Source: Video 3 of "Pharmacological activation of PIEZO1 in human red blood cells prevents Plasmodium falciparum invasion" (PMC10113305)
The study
The authors treat human red blood cells (RBCs) in vitro with chemical activators of PIEZO1, a mechanosensitive cation channel, and test what this does to the cells and to their infection by the malaria parasite Plasmodium falciparum.

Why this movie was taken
It is part of the basic description of how RBCs respond to the PIEZO1 activator Yoda1, alongside recordings with DMSO vehicle and with 1 µM Yoda1. Uninfected human RBCs sit in a poly-L-lysine-coated slide chamber in complete medium (RPMI/albumax), set at 37 °C and 5% CO2. Medium containing 5 µM Yoda1 is flushed in at time 0; recording starts before that. Single brightfield panel, no fluorescent marker, 63× objective, one image every 2 s. The printed clock runs from -9 to 70 s. A white scale bar is at lower right; its length is not stated for this movie.

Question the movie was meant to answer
Does adding 5 µM Yoda1 affect the shape of human RBCs, and if so, how and how soon?

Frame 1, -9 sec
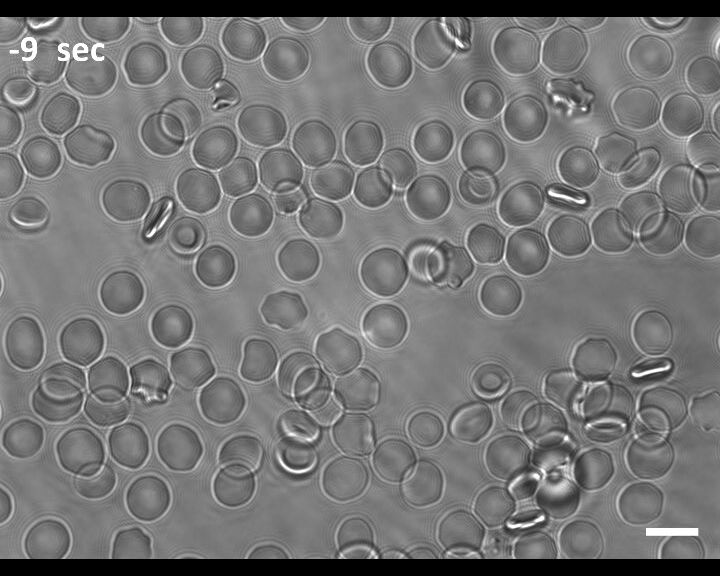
These human red blood cells are at rest, nine seconds before Yoda1 arrives, and most hold the discocyte shape. Face-on cells have smooth, round outlines with a graded centre, and a few standing on edge appear as thin rods, confirming that they are flattened discs. Having no nucleus or internal scaffold, each cell owes its form to a lipid bilayer anchored to a spectrin-actin skeleton, with membrane area in excess of what its volume needs. That excess lets it deform in capillaries, and makes shape sensitive to cell volume and to the area balance between the bilayer leaflets.

From other work, PIEZO1 opens under membrane tension and admits calcium, which the PMCA pump normally keeps at nanomolar levels. Raised calcium can open the Gardos potassium channel, so that KCl and water leave and the cell shrinks; it can also activate scramblase and disturb the skeleton. Yoda1 favours the open channel without a mechanical stimulus, so the experiment asks whether chemical opening alone reshapes the cell.

The baseline is not uniform: a few cells are already scalloped or spiky, probably from ageing, handling or contact with the poly-lysine surface. Any response must therefore be judged by smooth cells changing shape, not by the mere presence of crenated ones.

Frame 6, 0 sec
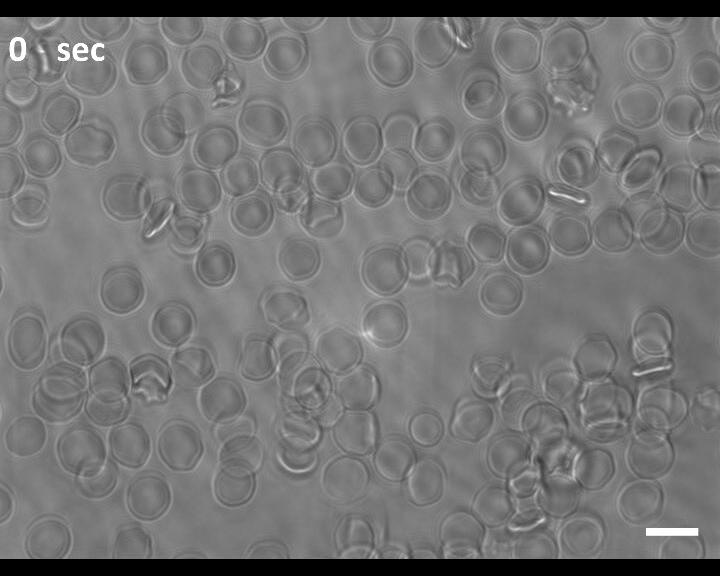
The red cells keep their resting form right up to the flush: from -9 to -1 s the smooth discocytes stay smooth, and the few scalloped cells grow no worse. Adhesion to poly-lysine and minutes-old culture conditions alone are therefore not driving crenation on this timescale. Only the loosely held cells in the piled group rock or shift.

At 0 s the Yoda1 medium arrives, and the response visible so far is mechanical. Most cells stay anchored, while some outlines appear doubled or in new places beside them, as expected if weakly attached cells are being carried by the flow. Blurring and overlaid outlines in this frame rule out judging fine membrane texture, so its apparent folds should not be read as crenation.

Flow shear could itself briefly tense membranes and open PIEZO1, which is why the DMSO flush matters. Yoda1 is probably only beginning to reach the channels, and no smooth cell has convincingly changed shape.

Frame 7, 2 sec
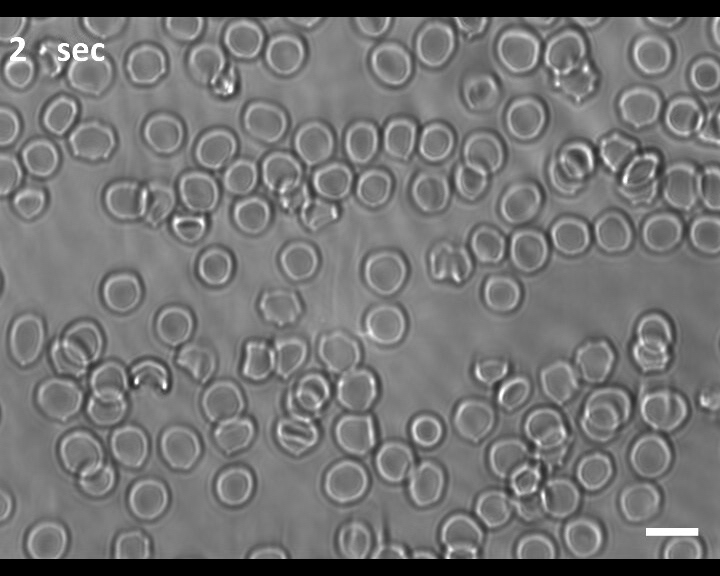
Two seconds into Yoda1, the main change is still mechanical: the flow has laid over or carried off loosely attached red cells, while well-anchored ones keep their places. The bright edge-on rods are no longer upright, and several cells in the groups now lie folded, cup-like or tilted, as soft discs tethered at one point would under shear.

Most isolated face-on cells remain smooth and rounded, so there is no population-wide crenation yet. Some cells, mainly in the groups, have a corner or a small point, mostly on the same side of the cell. That shared direction fits drag against an attachment rather than spicules, and in the separate DMSO recording the vehicle flush also draws cells into teardrops, all pointing one way.

The thick outlines and smaller-looking faces come from a focus shift, so they are not evidence of shrinkage. PIEZO1 may already be admitting calcium, since channels open in milliseconds once activated, but Gardos-driven water loss and skeletal changes probably need longer to reshape the cell.

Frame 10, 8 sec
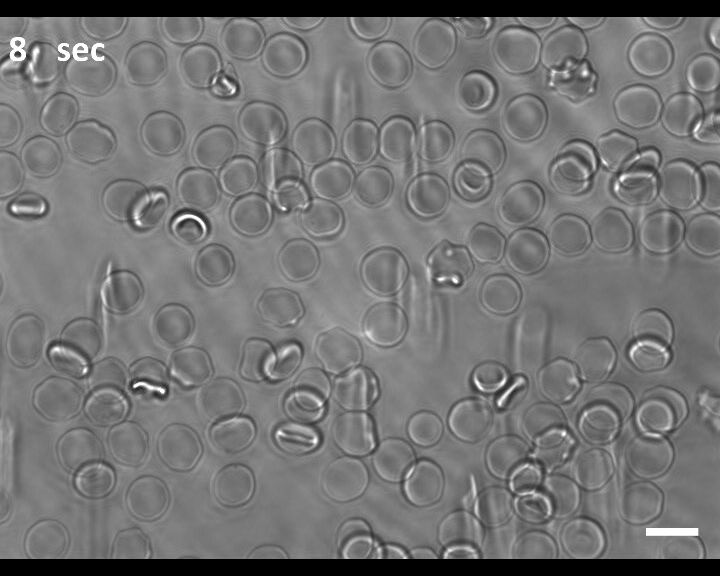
The red cells are mostly recovering from the flush rather than changing shape in response to Yoda1. Several tethered cells that were folded or pulled into corners at 2 s have opened into broader discs by 8 s, while others are tipping back toward their edges, some of them where edge-on cells stood before the flush. Such quick unfolding suggests the spectrin skeleton and bilayer are still compliant and elastic, without the stiffening that severe dehydration would bring. The flow had therefore pressed these cells over without detaching them. Streaks show that loose cells are still being carried past.

Most isolated discocytes remain smooth. A few cells keep angular or scalloped rims, including one that was already scalloped, and one formerly folded cell now shows clear points; unfolding may simply have exposed these. The outlines are fainter and the faces look broader as focus changes, so this does not show swelling.

Calcium may already be entering through PIEZO1, but any downstream water loss or membrane remodelling has not yet produced general crenation.

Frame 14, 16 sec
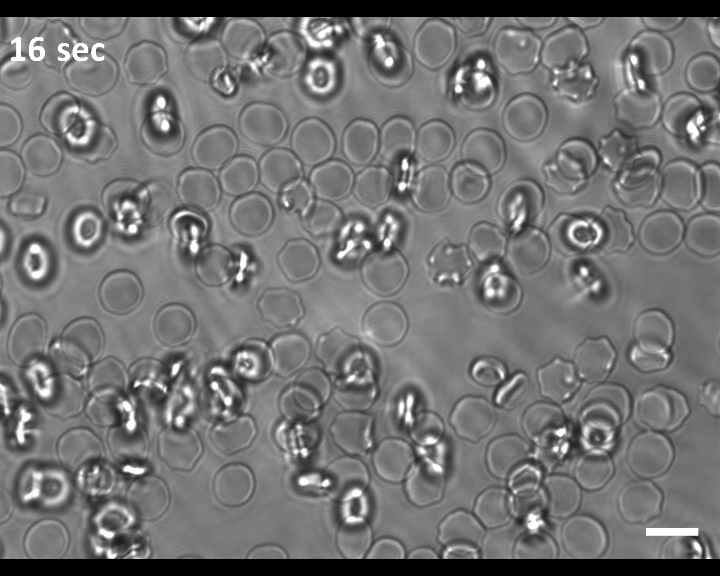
The first changes that look like a Yoda1 response are appearing: a subset of anchored red cells is starting to crenate. They follow a second surge of flow. Tethered cells that had sprung open by 10 to 12 s are folded again at 14 s amid fresh streaks, and by 16 s the flow has eased, leaving many loose cells settling onto the layer. A few cells have points at 14 s, but some of them were also drawn into corners at 2 s, so 16 s is the first convincing time.

Near the piled group, a cell that was smooth at 8 s now has a scalloped rim, and its angular neighbour has become spiky. Several isolated, face-on discs have turned polygonal, resembling early echinocytes. These keep their points with the flow gone, so drag is a weak explanation. Many neighbours remain smooth, so cells differ in timing, perhaps through channel number, calcium pumping or age; the second surge may also have renewed the drug unevenly.

Calcium entry through PIEZO1 is probably opening Gardos channels, and even slight KCl and water loss would leave excess membrane that buckles against the spectrin skeleton. Yoda1 inserting into the outer leaflet could also favour spikes, and this movie cannot separate the two. The high-contrast bodies lie above the focal plane, so their mottling is not firm evidence of crenation.

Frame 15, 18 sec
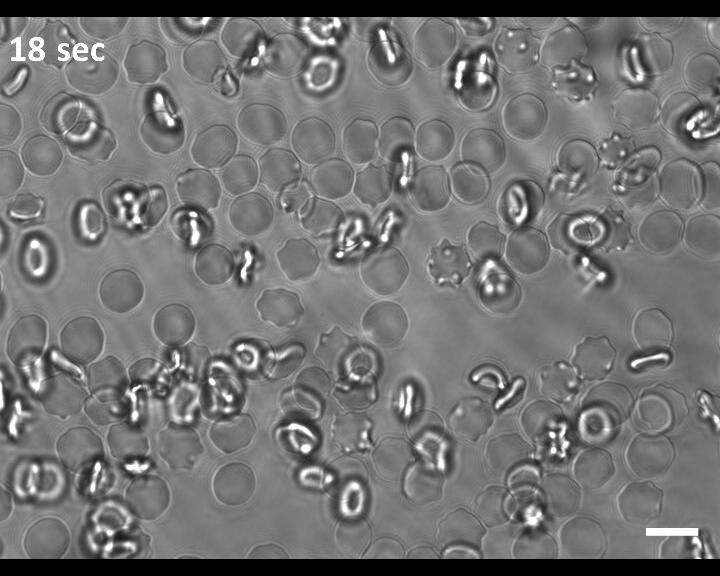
Crenation is advancing quickly in the cells that had already begun: within two seconds, early polygonal echinocytes gain more numerous, sharper projections. The anchored, roughly square cell below the overlapping pair becomes finely spiny, a nearby hexagonal cell becomes scalloped, and the most spiky isolated cell now shows discrete bumps across its face. Others that were smooth or barely angular have gained points. The focus has shifted, which may help reveal bumps, but neighbouring discs remain smooth in the same plane, so the rim changes are real.

Cells at the scalloping stage keep about their resting footprint, but at least one more advanced cell does not. The angular cell beside the tilted oval at upper right is now a compact, spiny body whose footprint between the spicules is about 30% below its resting size. Spicules thus seem to start before the cell draws in. Water loss alone is probably an incomplete explanation: outward points at unchanged footprint also suggest an outer leaflet expanded relative to the inner one, or altered skeletal tension. Volume is not measured. Calcium entering through PIEZO1 probably drives this, with spectrin elasticity limiting each bump to a small membrane patch.

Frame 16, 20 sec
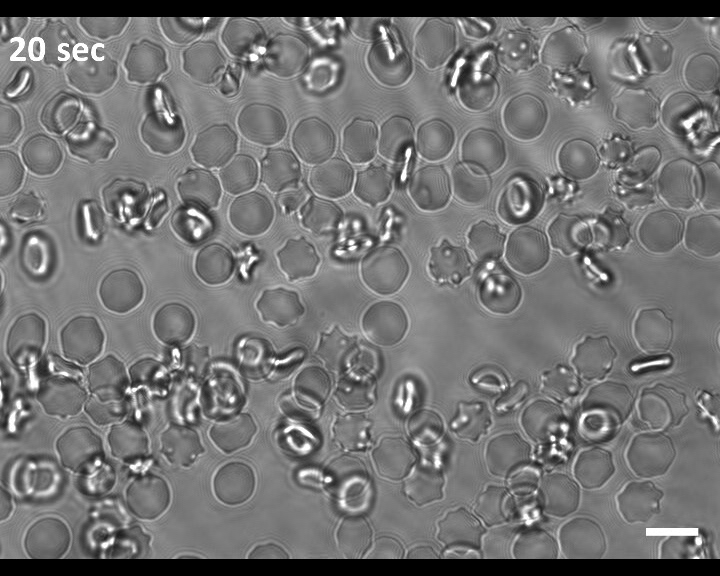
Crenation is now recruiting new red cells as well as deepening in those already affected. A large isolated disc above the left-hand cluster, nearly smooth at 18 s, has become polygonal, while scalloped cells below that cluster and near the centre have gained sharper points and bumps across their faces. Cells at different stages suggest a sequence from faceted rim to scallops to spiny echinocyte, each step taking only seconds. Rounder neighbours stay smooth in the same, slightly shifted focal plane.

Long delay, then quick change in individual cells, suggests a threshold, probably the calcium level that opens enough Gardos channels. PIEZO1 is sparse in red cells, so copy number could stagger their timing. Yoda1 inserting into the bilayer should act more uniformly, which weakens that alternative without excluding it.

I was too dismissive of all high-contrast cells: one on edge beside a smooth disc now has distinct projections, suggesting crenation does not require flat adhesion.

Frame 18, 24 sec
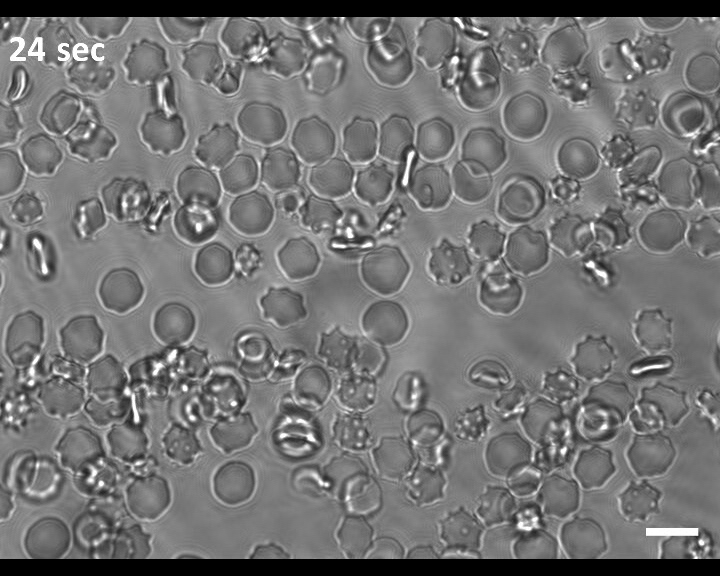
Crenation is spreading through the red cells and maturing: rims that were only faceted now scallop, and scalloped cells extend bumps across their faces. The isolated disc above the edge-on cell at the right gains a toothed rim, and the large smooth disc near the centre becomes polygonal. Advanced cells also draw in fast: in these four seconds the footprint falls by about a quarter in the spiny cell below the left-hand cluster, and by nearly 30% in an isolated one at lower right. Smooth neighbours keep their size in the same plane, so focus does not explain it. Rounding up as spicules form, or some Gardos-driven water loss, could; volume is unmeasured.

One central scalloped cell goes the other way, its points flattening through the interval into blunt corners while its neighbour below stays scalloped and sharpens. Early crenation is thus probably not strictly one-way, as I implied. Calcium pumping by PMCA or local re-adhesion might relax a shallow shape, but this movie cannot tell which. Some discs remain smooth, so the staggered response continues.

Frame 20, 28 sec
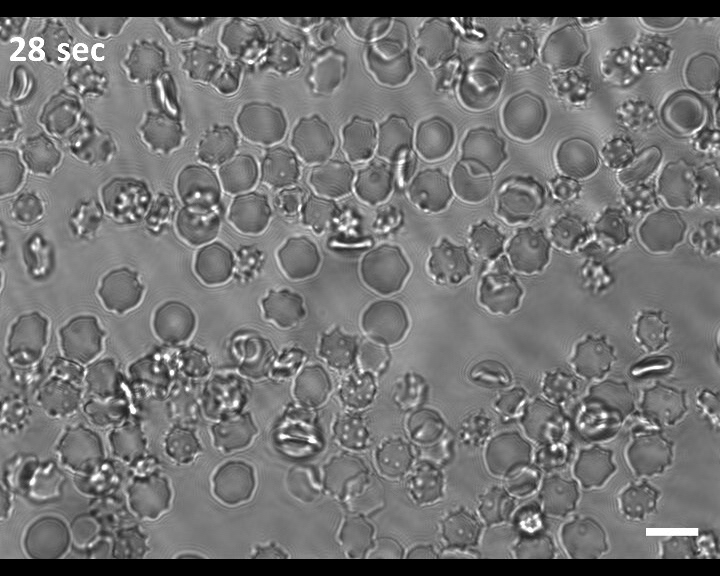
The red cells are moving further along the echinocyte sequence, and advanced ones are losing their disc form. Several tilted or edge-on cells, including the folded one below the overlapping pair at right, become compact, knobbly bodies by 28 s. Nearby edge-on rods stay smooth, so focus alone is unlikely to explain this. Some cells may also have rolled as the projections formed, so an apparently smaller footprint is not proof of lost volume.

Recruitment continues too. The isolated disc at left, nearly smooth until 26 s, has a toothed rim two seconds later, while a faceted cell in the lower centre gains bumps by 26 s and is spiny by 28 s. This again suits a threshold followed by rapid buckling, probably as calcium entry drives water loss and membrane or skeletal remodelling.

The central cell whose points flattened earlier remains bluntly polygonal, so its relaxation has lasted at least these four seconds. Several large face-on discs are still smooth, showing that the response is not yet universal.

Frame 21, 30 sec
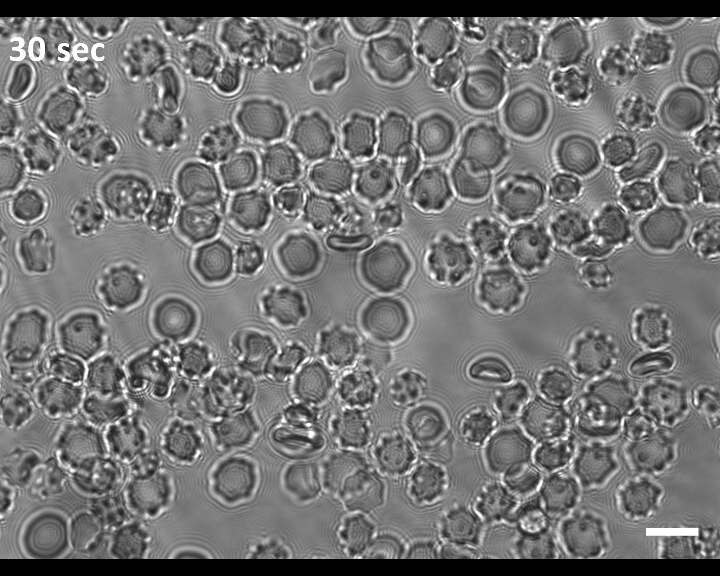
The red cells mostly hold the stage they had reached; this two-second step brings modest progress rather than a new phase. The isolated disc at left that had just become toothed now has distinct rounded bumps around its rim, so its crenation is persisting and probably deepening. One cell in the right-central group, partly folded at 28 s, now lies face-on with a scalloped outline, suggesting that a crenating cell can still unfold and has not become rigid.

Focus has shifted strongly, so thicker rims and changed facial dots are not new spicules or lost ones, and the rounder look of a few compact cells does not establish sphering. The shift is still a useful check: scalloped cells remain scalloped in both planes, while several round discs and edge-on rods remain smooth.

Those smooth cells have shared the Yoda1 medium with crenated neighbours, which fits differences in PIEZO1 number, calcium extrusion or Gardos activity, though none is measured here.

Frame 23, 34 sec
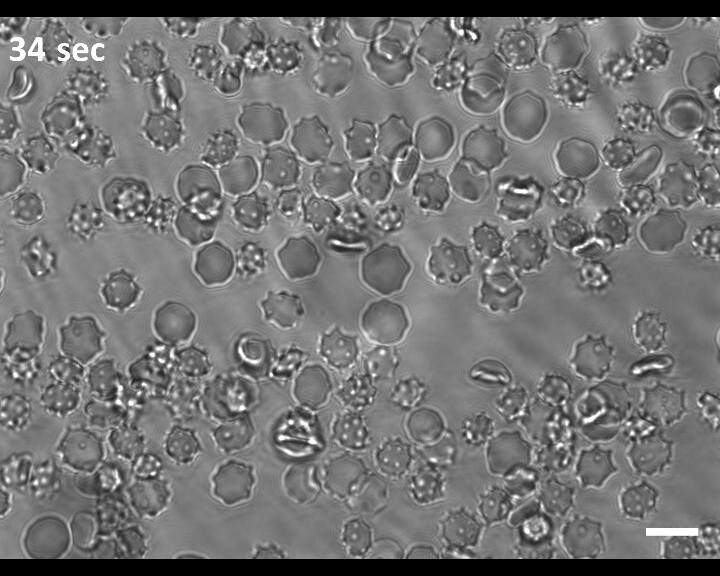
The red cells are continuing to crenate, and one of them shows a complete switch. The isolated disc at left, toothed but still broad at 30 s, fills its face with bumps and draws in by 34 s, losing about a quarter of its footprint in four seconds. Earlier-stage cells move more slowly. The isolated disc beneath the edge-on pair at lower centre goes from bluntly polygonal to scalloped, and the disc left of the central edge-on rod, whose points had flattened, regains sharper corners, so its relaxation was only temporary. Sharper focus exaggerates both, but it also shows that some discs I counted as smooth were shallowly faceted, their corners hidden by fringes.

Advanced echinocytes hold their form and carry fairly evenly spaced bumps across the face as well as the rim, so the whole membrane is involved, not just the adherent edge. Such spacing probably reflects bilayer bending balanced against stretching of the spectrin network.

A scalloped cell at right-centre develops a bright fold, suggesting it is tilting or buckling while still deformable. A few round discs and edge-on rods remain smooth, so the response is still incomplete.

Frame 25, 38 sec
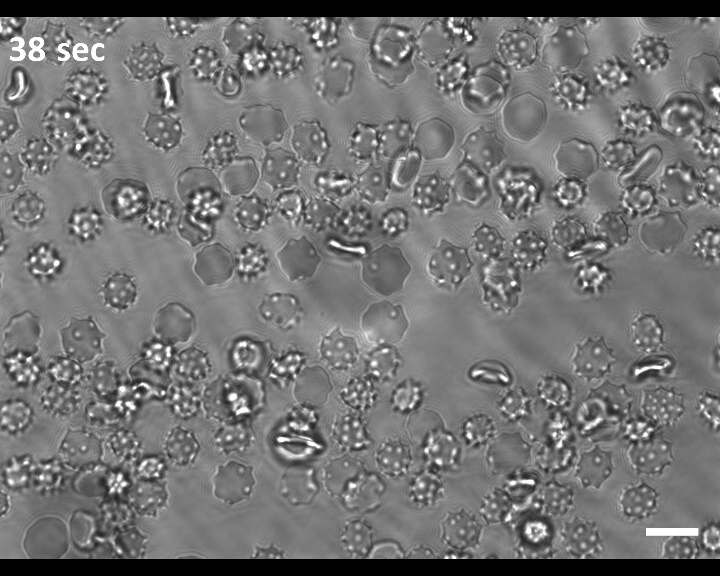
Crenation is now reaching red cells that had held out, while cells lying folded or on edge crumple into knobbly bodies. The folded cell right of centre, which carried a bright bar at 34 s, breaks up into bumps by 36 s and is irregularly spiny by 38 s. The fold I noted in the scalloped cell below it has likewise given way to a lumpy surface. The lower cell of the overlapping pair left of centre bends sharply between 36 and 38 s, so it remains flexible. These changes suggest that bilayer and spectrin tension, shifted probably by calcium entry, water loss or both, now overrides the folded disc shape.

Among flat cells, the two large touching central discs have uneven rims and each shows a facial bump. Refocusing thins all outlines and brightens bumps, so those bumps may be slightly older, and thin rims do not mean shrinkage.

A few discs and the clearest edge-on rods still lack spicules, so the delay between cells now exceeds 20 s.

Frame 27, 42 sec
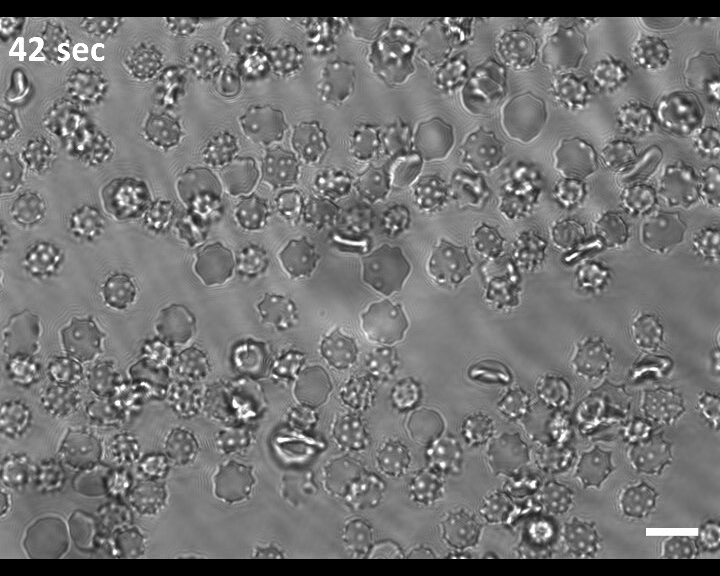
The red cells are still being recruited, and edge-on discs that had resisted are now crumpling. The upright rod near the upper left becomes mottled by 40 s and beaded by 42 s, while the rod at lower right kinks and roughens. The sharply bent lower cell of the overlapping pair has become an irregular knobbly body, so its fold was probably a step in buckling rather than just a sign of flexibility.

Flat cells can also advance quickly: the polygonal disc left of the central rod grows teeth by 40 s, then more facial bumps, as its footprint narrows slightly. The large disc beside it keeps its width, so focus alone is a poor explanation. Its rim is probably being drawn in as spicules form, perhaps with Gardos-driven water loss, though volume is unmeasured.

That large disc gains only a second facial bump, and the big round cell at lower left stays smooth. Exposure to Yoda1 alone therefore does not set the timing; calcium handling probably differs between cells.

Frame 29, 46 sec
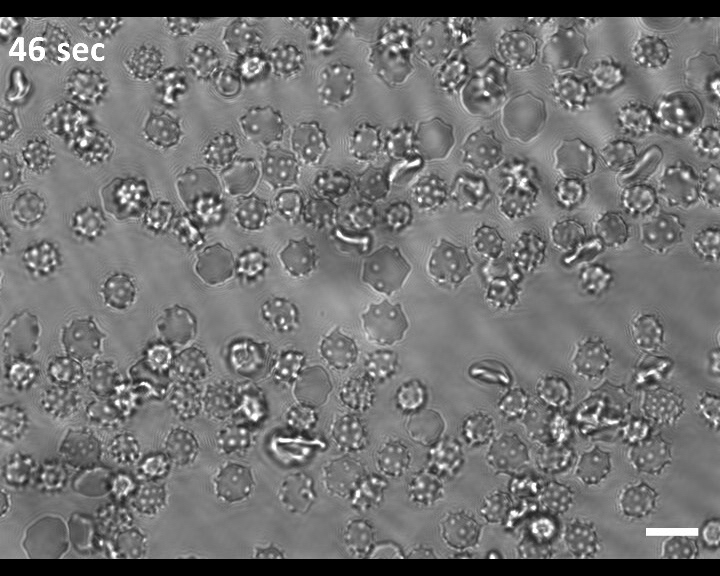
The red cells are now mostly maturing along the echinocyte sequence, with few new recruits. The toothed disc at far right had an almost clear face at 42 s and carries about three facial bumps by 46 s, as its footprint falls by about a fifth. The isolated angular cell left of centre rounds up as its bumps become more evenly spaced, and an irregular disc near the top does the same. Spicules therefore seem to spread from rim to face while the cell becomes more compact, as expected if the bilayer and spectrin network settle into a more even, lower-energy pattern. Focus may sharpen some bumps, but not explain the changed outlines.

Folded and edge-on cells are still bending: the smooth oval above centre narrows into a bright crease, and the central rod curves further without spicules. Crumpling can thus begin as a bend, before any bumps are visible.

A few discs are still bare-faced at 46 s, among them the large lower-left one, whose rim is only slightly stepped. Uneven PIEZO1 activity or calcium handling therefore remains plausible.

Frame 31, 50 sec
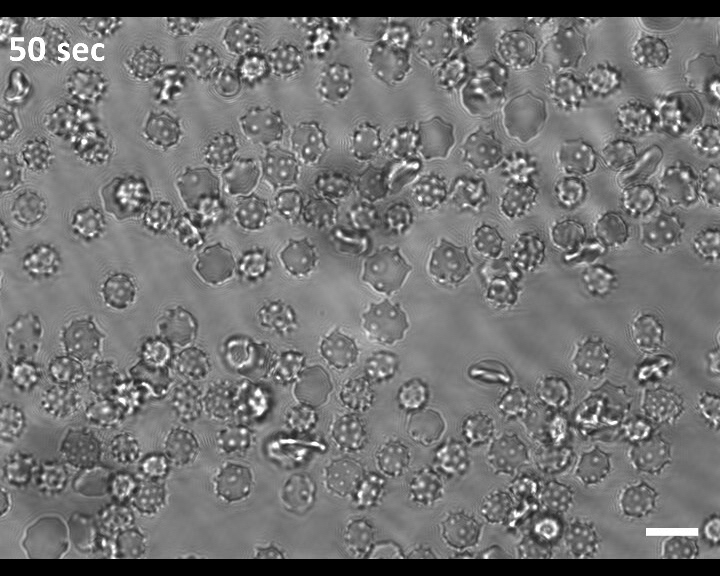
The red cells are filling in spicules at stages already reached, and the slowest discs are finally yielding. In the large touching pair at centre, the upper cell's points sharpen and a third bump shows clearly near its rim, while the lower also gains a third. A scalloped disc at upper right goes from bumps along one edge to a bumpy face by 50 s, so this step can still take only seconds. The large lower-left disc, counted as smooth until now, has corners along its rim, though its face is bare. The oval disc left of lower centre stays at that same stage, angular and bare-faced without visible progress.

Folded cells diverge: the crease at right becomes knobbly, whereas the creased oval above centre and the curved central rod broaden again. I was too quick to treat such bends as early crumpling; these two may simply be tilting or flexing. A toothed cell near the bottom also turns into a smoother oval, perhaps by rolling or partial relaxation.

Discs can therefore sit at a shallow, faceted stage for many seconds, as expected if calcium entry barely outpaces extrusion in those cells. Some edge-on cells remain smooth.

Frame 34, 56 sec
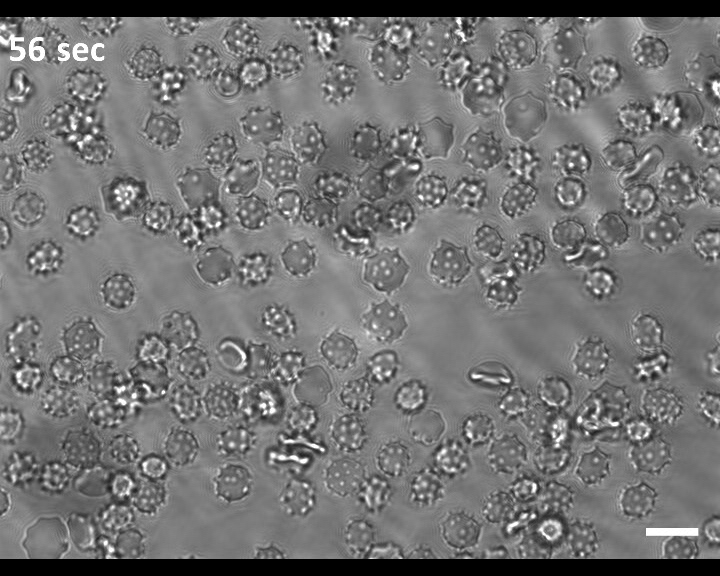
The red cells are still adding spicules, and the slow cells are following the same route from rim to face. In the large touching central pair, the upper disc goes from three facial bumps to five or six and the lower from three to four or five, and both footprints start to shrink. A sparsely bumped disc in the right-central group becomes densely spiny by 54 s. Tension across the bilayer and spectrin network thus seems to keep shifting after the rim has buckled, probably with continued calcium entry and perhaps Gardos-driven water loss.

The toothed cell near the bottom that smoothed at 50 s is bumpy again, so it had probably rolled or briefly flexed rather than recovered. The curved central rod, which I reread as merely flexing, now has a knobbly margin, so its bend may have been part of crumpling after all. An edge-on cell at far right also becomes spiny.

The large lower-left disc now has a shallowly toothed rim but a bare face, so it is entering the response slowly. One tilted disc at right-centre still has no spicules, so resistance persists nearly a minute after Yoda1.

